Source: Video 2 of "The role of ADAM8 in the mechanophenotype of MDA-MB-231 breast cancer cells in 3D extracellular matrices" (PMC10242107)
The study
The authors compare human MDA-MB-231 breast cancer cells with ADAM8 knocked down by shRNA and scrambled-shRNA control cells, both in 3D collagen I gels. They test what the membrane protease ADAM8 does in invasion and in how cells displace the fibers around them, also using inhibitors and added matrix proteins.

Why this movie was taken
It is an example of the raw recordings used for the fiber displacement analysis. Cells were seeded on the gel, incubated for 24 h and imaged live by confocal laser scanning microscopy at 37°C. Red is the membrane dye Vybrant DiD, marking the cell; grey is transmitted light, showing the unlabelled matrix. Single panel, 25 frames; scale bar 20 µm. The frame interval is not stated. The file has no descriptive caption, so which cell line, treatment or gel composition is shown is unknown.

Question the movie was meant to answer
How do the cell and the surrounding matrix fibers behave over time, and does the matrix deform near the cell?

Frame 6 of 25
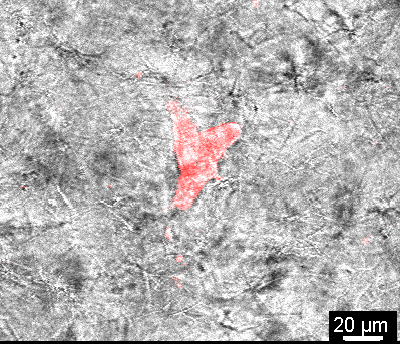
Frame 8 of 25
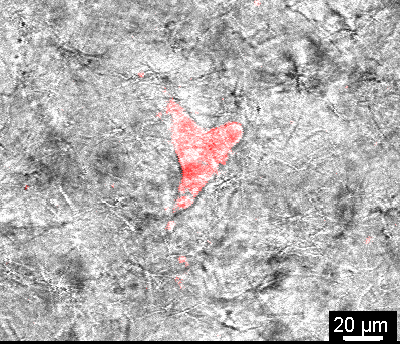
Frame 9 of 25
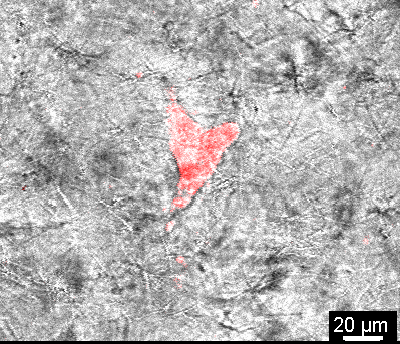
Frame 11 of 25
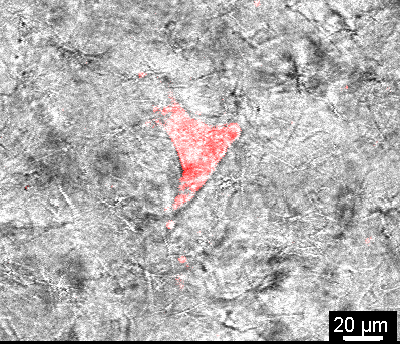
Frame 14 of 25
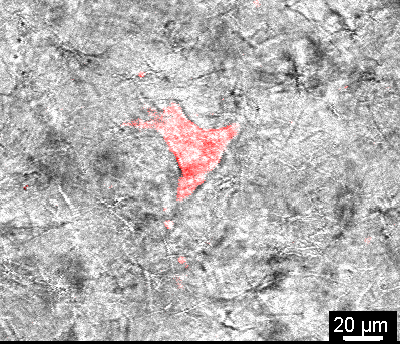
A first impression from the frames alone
A rear process appears to pinch off a body that rounds up, becomes refractile and stays on the matrix. Seen: the nearest spot is faint and elongated at frames 6-9 and moves toward the cell by about 4 µm between frames 6 and 8. From about frame 10 it is compact, round and bright in transmitted light with DiD at its edge. It then stays in place while the cell end retreats. The sequence is approach, rounding, then arrest. Inference: a tethered process was severed around frames 9-10 and its end relaxed into a round, closed fragment. Established: migrating cells can leave membrane on retraction fibers, but at about 4-5 µm this body looks larger than typical migrasomes. A detached cytoplasmic fragment, bleb or large vesicle is therefore possible. Whether it is truly severed is not resolved.

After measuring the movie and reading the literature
Cancer cell leaves a rounded membrane body behind
Behind one breast cancer cell in a collagen gel, a mobile, elongated membrane-stained body stopped moving, became round and stayed on the matrix while the cell pulled away; it may be a fragment or large vesicle left by the cell, but the recording cannot show that it was cut off.

What cannot be shown comes first: that the body was severed, sealed, or filled with cytoplasm. The movie is one displayed plane of what Methods describe as 3D stacks, with a membrane dye only. All that follows is one body behind one cell in one of four movies.

The supplement identifies an ADAM8-knockdown MDA-MB-231 cell in pure collagen, 120 min, about 5 min per frame.

The body is real. After registration, a DiD-positive object appears beyond the rear at frames 5-6, moving about 4.5 µm away from the cell, then 4 µm toward it by frame 8. From frame 11 it stays within about 0.5 µm. Its aspect ratio is 2.0, 1.7, 1.4, 2.0 at frames 6-9 and about 1.1 from frame 12, although the DiD-only outline stays irregular (1.2-1.8). It is the strongest new bright feature outside the cell's path (48.8; next 21.2). The core is 3-4 µm, 4.5-5 µm with DiD.

Two corrections. The body is already bright at frame 6, so only rounding begins near frame 10. The DiD rim is partly red clipping over a bright core.

Was it pinched off? For: the rear's lowest point stays at the same height at frames 6-11 and leaves at frame 12, as the body finishes rounding. Release of a tethered tip would do this. Against: no DiD bridge is seen at frames 5-25; the dark line toward the body resembles earlier frames and overlaps the cell edge and a pre-existing fibre; it fades gradually rather than breaking; the rear point shifts sideways at frames 7-8; there is no large recoil. I put severing within the movie at about 35%, at frames 11-14 if at all.

Focus deserves care. Global sharpness and distant matrix are stable. But a nearby old DiD spot dims from 38 to 24-26 at frames 4-5 and recovers by frame 8, and local texture correlates less at frames 5-7. The sudden appearance may be partly focal; the later rounding, with controls steady, is less easily explained so.

The other movies do not repeat it, 0 of 3. No link to ADAM8 can be drawn.

In the passages, Figures 1-2 and supplement text examined, the paper reports fibre displacement and no remnants; Figures 3-5 were not opened. The nearest opened work is swelling on retraction fibres maturing into migrasomes (also); large oncosomes match in size. What is new is only the move, arrest and rounding sequence, once, in collagen.

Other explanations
1. Still attached by a thin or out-of-plane fibre (about 25%): for, one displayed plane of 3D stacks, gradual fading of the dark line; against, the body does not move as the cell leaves.
2. Migrasome swelling on a fibre (about 25%, overlaps the best reading): for, place, roundness, fixation; against, 3-5 µm is at or above the usual 0.5-3 µm, appearance in 5-10 min is fast against hours, and it was mobile and elongated first. No marker.
3. Focus or z-motion of an existing object (about 15%): for, the DiD control spot dips at f4-5, local texture correlation is lower at f5-7, and the body goes from faint to bright at f5-6; against, sharpness (84-87) and distant matrix (0.96-0.99) are stable, the object moves laterally, and it rounds at f9-12 when the controls are steady. A local z-shift of the process is not excluded.
4. Debris, dye aggregate or shed bleb that lands (about 10%): for, DiD was added to the medium, DiD spots are common, and identity with the process is uncertain before f6; against, it appears in the rear path beside the process.
5. Registration or spliced frames (under 2%): checks.

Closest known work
Nearest opened: PMC9950420 (passages): local swellings on retraction fibres, growing to several µm, stabilised by tetraspanin 4. Same: a swelling left at a retracting rear. Differs: no collagen gel, no tip that moves, arrests and rounds in the passages read.
PMC11473597 (passages): migrasomes at fibre tips or junctions, 0.5-3 µm, forming over hours; retractosomes by fibre breakage in minutes, 50-250 nm.
PMC13673460 (passages): cancer migrasomes, 0.5-3 µm, including breast cancer; marker criteria not testable here.
PMC4484459 (passages): large oncosomes, 1-10 µm, from shed blebs; size matches, rear tether does not.
PMC12540046 (passages): blebbisomes about 10 µm, motile; this body is smaller and still.
Search listings only, not opened: PMC7842960, PMC7842913, PMC4063953 (cell fragmentation from failed rear detachment in Bartonella effector work), PMC10431708 (fibroblast membranous tracks), PMC6863396 (rear retraction in 3D).
Left as new: only the sequence move, arrest, rounding of one 3-5 µm body behind one MDA-MB-231 cell in collagen.

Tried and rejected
Stage drift: removed, result unchanged. Global refocus: sharpness and distant matrix stable, but nearby controls dip at f4-7, so not excluded for the appearance. Chance bright texture: rejected, extreme of the field. Hollow DiD rim as biology: unreadable, red clips. DiD bridge to the cell: none found; the same map does show the process strand of f1-2. Dark tether: not separable from the cell edge and a pre-existing fibre; similar darkness at f1-7 and gradual fading. Refractility starting at f10: rejected, bright from f6. Repeat in SV1, SV3, SV4: 0 of 3; the automatic bright-spot screen is not discriminating there, since larger steps occur without DiD.

